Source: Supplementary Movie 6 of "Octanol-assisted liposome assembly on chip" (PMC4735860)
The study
The authors make cell-sized liposomes in a microfluidic chip, using 1-octanol as the lipid-carrying phase, and test the properties of the vesicles. There are no living cells; this is a cell-free system.

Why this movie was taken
It belongs to a test of the vesicle boundary using α-haemolysin, a protein that forms 1.5-nm pores across a single lipid bilayer and lets small molecules pass. This movie is the control without α-haemolysin. The inner solution contains the small fluorescent dye Alexa Fluor 350 (0.5 mM), HEPES buffer, glycerol and poloxamer 188. The lipid is DOPC with 0.1% of the fluorescent lipid Liss Rhod PE; the outer solution contains poloxamer 188 and glycerol. Fluorescence microscopy, greyscale. Two image panels are side by side, with clock and scale bar at the right. The panels are unlabelled: the left is probably the Alexa Fluor 350 dye and the right probably the fluorescent lipid. 10 frames, printed clock 0.0 to 4.5 min (about 0.5 min apart if evenly spaced). Scale bar 10 µm.

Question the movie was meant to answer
Does the dye fluorescence inside the vesicle change over time when no pore protein is present, and if so, by how much?

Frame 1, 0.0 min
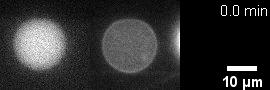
The system is a single synthetic vesicle about 18 µm across: a watery lumen enclosed by a DOPC boundary that should be one bilayer thick once the octanol used in assembly has separated off. The lumen holds Alexa Fluor 350, a small, charged dye. Such molecules dissolve poorly in the oily core of a bilayer, so an intact membrane should hold them for far longer than minutes, even with a steep concentration gradient pulling them out. α-Haemolysin would open 1.5-nm water-filled routes wide enough for the dye; here it is absent, so the movie tests the bare membrane. Any dimming would have to come from slow leakage, membrane defects (perhaps from residual octanol) or photobleaching, which loss of signal alone cannot separate.

At the start the vesicle is loaded and sealed enough to hold a gradient: dye fills the lumen while the surroundings stay dark. The Rh-PE lipid outlines a closed, smooth circle without an obvious octanol pocket; the haze inside it is probably out-of-focus membrane above and below. The round shape suggests no strong osmotic imbalance. A lipid-bright neighbour at the edge of the view is probably an octanol droplet or another vesicle. One frame cannot show whether dye is escaping.

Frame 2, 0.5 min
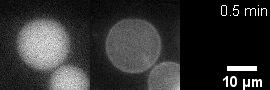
The vesicle keeps most of its dye, but the lumen has dimmed by about a tenth in this first half minute. That is a real fall, and the newcomer's glow can only mask it, because no dye-filled neighbour was there at the start. The surroundings stay dark, the diameter holds near 18 µm and the Rh-PE outline stays round and closed. The membrane signal also falls, by a few per cent, so part of the change may be shared by both dyes (bleaching, focus or position in the light field); a little leakage could add to it. A dark surround alone cannot exclude slow leakage, because escaping dye would be diluted quickly.

A second dye-filled vesicle has come up beside the first, which has itself shifted by about a micrometre; both are probably carried by residual flow in the chip. Their two lipid rims lie against each other or within a fraction of a micrometre, but each remains distinct and the dye-filled lumens stay apart, so they have not fused. The newcomer's lipid signal brightens toward the edge of the view, possibly from an attached or nearby octanol pocket. The earlier lipid-bright neighbour has left its position; whether it belongs to this newcomer cannot be told.

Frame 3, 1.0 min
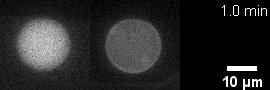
The two vesicles met and parted without joining. The dye-filled neighbour has gone, leaving the first vesicle with the same diameter, a closed Rh-PE outline and no visible tether or lipid patch where they had lain close together. This supports the earlier reading that they had not fused, and the brief encounter did not visibly breach the first vesicle. Two fluid DOPC bilayers do not readily merge, because hydration forces resist close contact; poloxamer 188 at their surfaces may add to that barrier. Residual flow probably carried the neighbour off, while the first vesicle stayed in place, perhaps resting against a chip surface.

The lumen still holds most of its Alexa Fluor 350, against a dark surround, but it has lost about another 6% of its starting signal and now stands near 84%. The side facing the departed neighbour falls a little more, as expected if some stray glow went with it, yet the far side falls too, so stray glow explains only part. The loss is already slower than in the first half minute. Bleaching or slow leakage remains possible; rapid emptying through an open defect does not fit.

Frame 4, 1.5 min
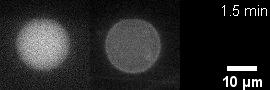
The vesicle keeps losing dye signal, but more slowly: the lumen drops by about 3% of its starting level, to near 81%. No neighbour adds light in either frame, so this fall cannot be lost stray glow; it must be bleaching, slow leakage or a drift in imaging. The surroundings stay dark, and the Rh-PE boundary remains closed and round at the same diameter. The membrane signal barely changes, which makes a focus shift a weaker explanation than before.

A small dye diffuses across a lumen this size in well under a second, so the contents should stay well mixed. A slow leak at any one point would therefore dim the whole lumen evenly rather than leave a dark patch near the defect, and the even signal alone cannot rule one out. The evidence for a tight membrane is the retained overall brightness. The vesicle's very slight shift is probably residual flow.

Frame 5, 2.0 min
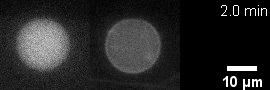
The vesicle loses about another 3% of its starting Alexa Fluor 350 signal, leaving the lumen near 77%, while the Rh-PE boundary stays round, closed and about 18 µm across. With no neighbour adding light, two successive half-minute intervals of small loss argue against a large or growing defect, but they show a slow decline that bleaching or a slow leak must explain. The steady diameter gives no sign of substantial net water flow across the membrane, which water crosses far more easily than the dye does.

The test has a limit. A lumen this size holds about 3 picolitres, and by a rough diffusion estimate a single 1.5-nm pore would take hours to drain it; emptying within minutes would need hundreds of pores. The loss seen here is too slow for that many open routes, but some nanometre-sized defects, perhaps from residual octanol, could still contribute.

A faint, thin lipid line now runs through the solution below the vesicle, clear of the rim; only hints of it were present before.

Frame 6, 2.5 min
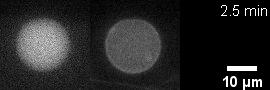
The dye loss has nearly stopped: the lumen falls by only about 1% of its starting signal, the surroundings stay dark, and the Rh-PE outline remains closed and round at the same diameter. The decline has thus slowed from about a tenth in the first half minute. A fixed leak should remove a constant fraction of the remaining dye per minute, so the slowing argues against a steady leak as the main cause of the early loss; bleaching or a change in illumination early on fits better, though a defect that closed cannot be excluded.

The Rh-PE membrane signal is as bright as before, which argues against a shift in focus hiding a dye loss. A small lipid-bright patch lies within the vesicle's outline near its rim, at the same place as in the two previous frames. It is probably a small excess of lipid or octanol remnant on the membrane above or below focus, with no dye loss tied to it. The faint lipid line below the vesicle persists and has shifted slightly.

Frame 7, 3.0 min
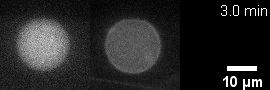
The vesicle barely changes: its Alexa Fluor 350 signal slips by about another 1%, to near 75% of the starting level, the surroundings stay dark, and the Rh-PE boundary remains closed and round at about 18 µm. The slow decline continues without speeding up, as weak bleaching or a very slow leak would give, and no breach has opened.

The lipid-bright patch noted at 2.5 min is still there, at the same spot relative to the vesicle and with similar brightness. In DOPC vesicles made this way, labelled lipids diffuse at about 1 µm² per second [PMC7322398], fast enough to spread around a vesicle this size within about a minute. A patch that stays put is therefore probably a separate lipid or octanol remnant rather than an uneven bilayer, and its fixed position suggests that the vesicle is not rotating. The fairly even rim elsewhere cannot by itself show that the boundary is one bilayer thick; that needs the α-haemolysin comparison.

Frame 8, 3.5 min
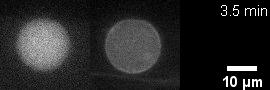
The vesicle still holds its dye. The lumen's Alexa Fluor 350 signal slips by about 1% again, and the Rh-PE boundary stays closed and round at about 18 µm with an unchanged membrane signal. The loss remains slow and steady, which tightens the limit on leakage and bleaching but adds no new mechanism.

The lipid-bright patch inside the outline keeps its place near the rim, so it is probably a little excess lipid or residual octanol held on the membrane above or below focus. It has not made the boundary detectably leakier.

Outside, the lipid line below the vesicle has moved about 2 µm closer, and it now passes near the rim. It has stayed a single narrow line in several successive frames while shifting sideways, which fits a long, thin lipid thread, perhaps a tubule, carried by residual flow better than separate debris blurred during an exposure. The vesicle itself stays nearly still, perhaps resting on a chip surface.

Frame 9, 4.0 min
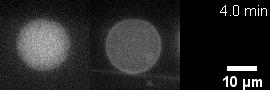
The vesicle still keeps its contents: its Alexa Fluor 350 signal slips by about 1%, to near 74% of the starting level, and the Rh-PE boundary stays closed and round at about 18 µm. Each recent half-minute loss is small, but all run the same way, so slow bleaching or a very slow leak is still at work.

More lipid material is passing outside. A glow has appeared at the edge of the view, probably an octanol droplet or another vesicle; the lack of an obvious dye counterpart favours a droplet, but too little is visible to decide. A small lipid speck lies below the vesicle. The thread, now clearer, has moved closer still and runs up to the rim, in front of it or behind it, at a similar tilt. The rim shows no dent or pull, so if the two touch, the contact is weak.

The lipid patch inside the outline persists, with no detectable change in the slow dye loss.

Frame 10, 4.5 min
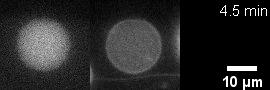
The vesicle ends the movie still loaded: its Alexa Fluor 350 signal falls by about 2% of the starting level in this interval, and the Rh-PE boundary stays round, closed and about 18 µm across. Over the full 4.5 min the lumen has lost a little over a quarter of its signal, more than half of it in the first minute, then more slowly throughout. No dye-filled neighbour was present at the start, so stray glow does not explain the total. The bare DOPC membrane therefore held most of its dye; bleaching probably accounts for much of the fall, but a slow leak is not excluded. This is the baseline for testing with α-haemolysin whether the boundary is a single bilayer, which this control cannot show alone.

The lipid thread below the vesicle is now brighter and gently bent, with its tilt reversed, as a flexible strand, probably a thin tubule, would be when flow moves its ends. It may join the lipid-bright bodies at opposite edges of the view, one newly visible and the other brighter, but no connection is visible. It passes close to the vesicle without denting the rim, and the dye loss stays slow.

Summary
The vesicle is a water-filled compartment about 18 µm across, enclosed by DOPC. Alexa Fluor 350 is small and charged, so it should hardly enter a bilayer's oily core; without α-haemolysin it has no protein pore to leave by. The membrane behaved much as that predicts: from 0.0 to 4.5 min most of the dye stayed in the lumen, the surroundings stayed dark, and the Rh-PE outline remained round, closed and constant in diameter to about 1%.

At 0.5 min a second dye-filled vesicle lay against or very close to the first; by 1.0 min it had gone, with no sign of fusion or breach. A faint lipid thread was visible outside from about 2.0 min, drifted up to the rim by 4.0 min, and was gently bent at 4.5 min.

The dye signal fell in every interval, quickly at first and then slowly. No dye-filled neighbour was present at 0.0 min, so lost stray glow cannot explain the total. The Rh-PE signal fell only about 7%, almost all by 1.0 min, so focus or illumination may explain part of the early dye loss but not the later decline. Bleaching is the likeliest main cause; slow leakage is possible.

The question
Yes, the dye signal changes, modestly. After background subtraction the lumen loses about 28% between 0.0 and 4.5 min: about 16% in the first minute, 23% by 2.0 min, then only about 3% of what remains per minute. The first frame is slightly saturated, so the true loss may be a little larger. A constant leak would not slow like this. The late rate, if it were all leakage, would by a rough estimate match only a few tens of 1.5-nm pores.

In the companion movie with α-haemolysin, the lumen signal falls by about 90% over the same clock time, and its fall speeds up after 2 min where this one slows. The control therefore shows that most of that loss needs the pore protein, if the two were imaged alike. It cannot separate bleaching from leakage, one vesicle gives no spread, and alone it does not show that the boundary is a single bilayer.

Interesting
1. Two vesicles lay rim to rim at 0.5 min and separated by 1.0 min without visible fusion. Hydration repulsion and poloxamer 188 may prevent merging. I am confident they did not fuse, but unsure they touched. Repeated encounters with and without poloxamer, using a different lumen dye in each vesicle, would test this.

2. A lipid thread crosses the view from about 2.0 min, moves sideways and changes tilt. It could be a membrane tubule drawn from passing vesicles or octanol droplets by flow. A thread is likely; its origin is a guess. Faster, wider imaging with flow stopped would show its ends and whether it retracts.

3. A small lipid-bright patch stays at nearly the same place inside the outline from 1.5 to 4.5 min, and probably from the start. Free lipids in vesicles made this way diffuse at about 1 µm² per second [PMC7322398], so a lasting patch is probably excess lipid or residual octanol rather than an uneven bilayer. Confocal sections and an octanol-soluble dye could locate and identify it.

